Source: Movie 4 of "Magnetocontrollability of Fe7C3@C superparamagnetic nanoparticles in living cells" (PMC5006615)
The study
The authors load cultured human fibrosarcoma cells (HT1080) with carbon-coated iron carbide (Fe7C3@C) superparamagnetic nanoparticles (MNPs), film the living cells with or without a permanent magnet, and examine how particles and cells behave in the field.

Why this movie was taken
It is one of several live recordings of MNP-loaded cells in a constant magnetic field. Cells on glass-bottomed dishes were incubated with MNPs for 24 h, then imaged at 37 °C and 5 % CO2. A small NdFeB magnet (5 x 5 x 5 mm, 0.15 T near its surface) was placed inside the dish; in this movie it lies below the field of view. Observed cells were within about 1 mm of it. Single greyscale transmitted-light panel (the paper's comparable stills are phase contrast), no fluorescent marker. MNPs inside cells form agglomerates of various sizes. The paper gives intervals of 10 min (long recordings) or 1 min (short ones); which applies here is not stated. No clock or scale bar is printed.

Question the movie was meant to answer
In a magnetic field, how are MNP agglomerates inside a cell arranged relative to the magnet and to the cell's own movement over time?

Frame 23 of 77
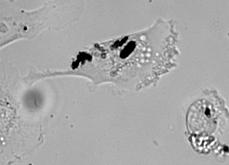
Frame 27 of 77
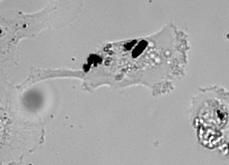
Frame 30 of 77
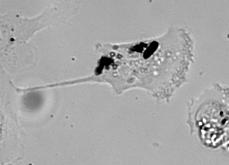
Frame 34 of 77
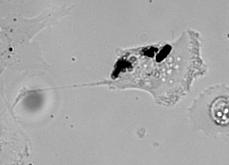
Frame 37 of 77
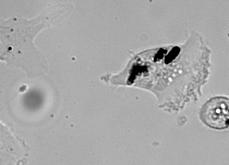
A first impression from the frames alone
Parallel rods keep a slit between them, while pieces that meet end to end join. Seen: the wedge and the largest rod lie side by side for much of frames 20-53, often with a thin pale gap, even when both sit against the margin. At 71-75 two rods again run parallel with a clear slit, and by 77 the pieces are stacked mostly end to end. Established: dipoles magnetised along one axis repel side by side and attract end to end. Inference: this selective contact may be a better sign of magnetic interaction than net position or absolute angle. Separate endosome membranes or cytoskeleton between the rods could also keep the slit.

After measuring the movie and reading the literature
Magnetic clumps touch sideways as well as end-on
In one cell carrying clumps of magnetic particles near a magnet, the pale slit between neighbouring clumps came and went in both arrangements, so a strict rule that side-by-side clumps stay apart while end-to-end clumps join does not hold there.

The deciding tests come first: no movie here offers a matched rod pair without a magnet, a turned field, or electron microscopy of the slit. The cause is therefore untested, and everything below concerns one cell.

The first reader proposed that magnetised rods keep a slit side by side and join end to end. I followed the largest rod through 77 frames and measured how dark the bridge to its neighbours was and whether each faced its side or end.

Part of the description stands. While the wedge faces the rod's flank (20-48), a clear slit shows in 19 of 29 frames. In the last twelve frames, stacked mostly along the rod, the pieces look joined in 11; among near-vertical end-on frames 58-66, six of nine are joined. The slit is resolvable, about 1-3 pixels.

A strict rule does not stand. The wedge gap shrinks from 5.4 pixels to contact, and wedge and rod are fused in seven of 29 frames (30, 38, 40-44), mostly when their centres lie almost level; plain segmentation merges them in the same frames. If the field points down the frame, that is where repulsion should be strongest. Two other clumps, nearly level, approach and merge by 10. A clump just below the rod's end hovers 2.6-2.7 pixels away in 9-11, with at most a partly dark bridge, and moves off in 12. End-facing neighbours keep clear slits in 49-52, 56, 63 and 64, and the stack that looked fused in 67-70 opens again in 71-74. The wedge differs from the rod's angle by 15-39 degrees in all 13 measured frames of 22-35. The early-late contrast has the predicted sign, but it is one pair, confounded with time (circular shift p about 0.12). Overlap in depth could fake joins in either geometry.

The simplest account, inferred, is that separate agglomerates are carried by a deforming cell: the stack forms as the cell reshapes and the rod comes to lie along a concave edge. The paper shows discrete agglomerates with gaps without a magnet (Fig. 5a) and after one (Fig. 6), so a slit alone is not a magnetic sign.

In other movies, close pairs show no consistent side-on preference, and the no-magnet movies give five detections. Elongated objects in Movie 5 do favour the vertical (95 of 191), in line with the paper's alignment claim.

The paper reports extended agglomerates along field lines, opposed by motility. Magnetic endosome chains that cell forces can break are known (PMC2850365). Nothing new is established; a weak magnetic bias remains possible.

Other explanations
1. Dipolar rule dominates contact. For: 19 of 29 side frames with a slit, 11 of 12 late frames joined. Against: side-on closure to contact (7 of 29 frames), near-level merger in 10, end-on approach without joining in 9-12, end-facing slits, re-opening in 71-74. About 0.1 as dominant cause; a weak magnetic bias beneath cell mechanics is not excluded (about 0.3, compatible with the best explanation).
2. Endosome membranes fill the slit. For: some small agglomerates lie in Rab5 endosomes. Against: the paper says many, especially big ones, do not colocalise and lie free (Figs 2, 5). Not resolvable here; about 0.15.
3. Optical artefact. Blur hides thin slits, and by simulation side slits are mostly slightly harder to see than end slits, so blur does not create the side/end contrast. Depth overlap may fake joins in either geometry. About 0.05 as the whole account.
4. One agglomerate reshaping. Pieces merge and split (9-13, 50-53, 67-74), so pieces other than R are not fixed objects. Compatible with the best explanation.

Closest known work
Nearest, opened: PMC2850365: magnetic endosomes in PC3 cells in a 76 mT field form chains of two to eight by dipole-dipole interaction, and chains sometimes dissociate when active forces exceed the magnetic cohesion. Same: end-to-end association of magnetic cargo in a field, reversible by cell forces. Different: small endosomes, homogeneous field; side-by-side slits not found in the passages read. 
PMC5006615 (opened, source): extended agglomerates along field lines, opposed by motility. 
PMC12702682 (opened by word search only): no match for chain or dipole. 
PMC1592113 (abstract only): internalised nickel nanowires orient in a field. 
PMC4728338 (abstract only): superparamagnetic wires rotated in cytoplasm. 
Left as new: nothing established. A side-versus-end contact rule was not found in the searches, but this movie does not support one.

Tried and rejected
Circular-shift test of joined state, early against late: p about 0.12, inconclusive. Bearings of close pairs in other movies: no consistent side-on excess; no-magnet counts too small. Joined-object axes in this movie are mostly 30-60 degrees from vertical (102 of 180 detections, correlated in time), but in Movie 5 they favour 0-30 degrees (95 of 191), which agrees with field alignment; no-magnet Movie 2 also favours 0-30 (28 of 41), largely uninterpretable because one glass-bound rod may repeat. Field direction in the frame is unmeasured; the paper says only that the magnet is below. Movie 2's rod is seen clearly inside the cell only in about frames 23-25. Halo and blur tested by profile and simulation.

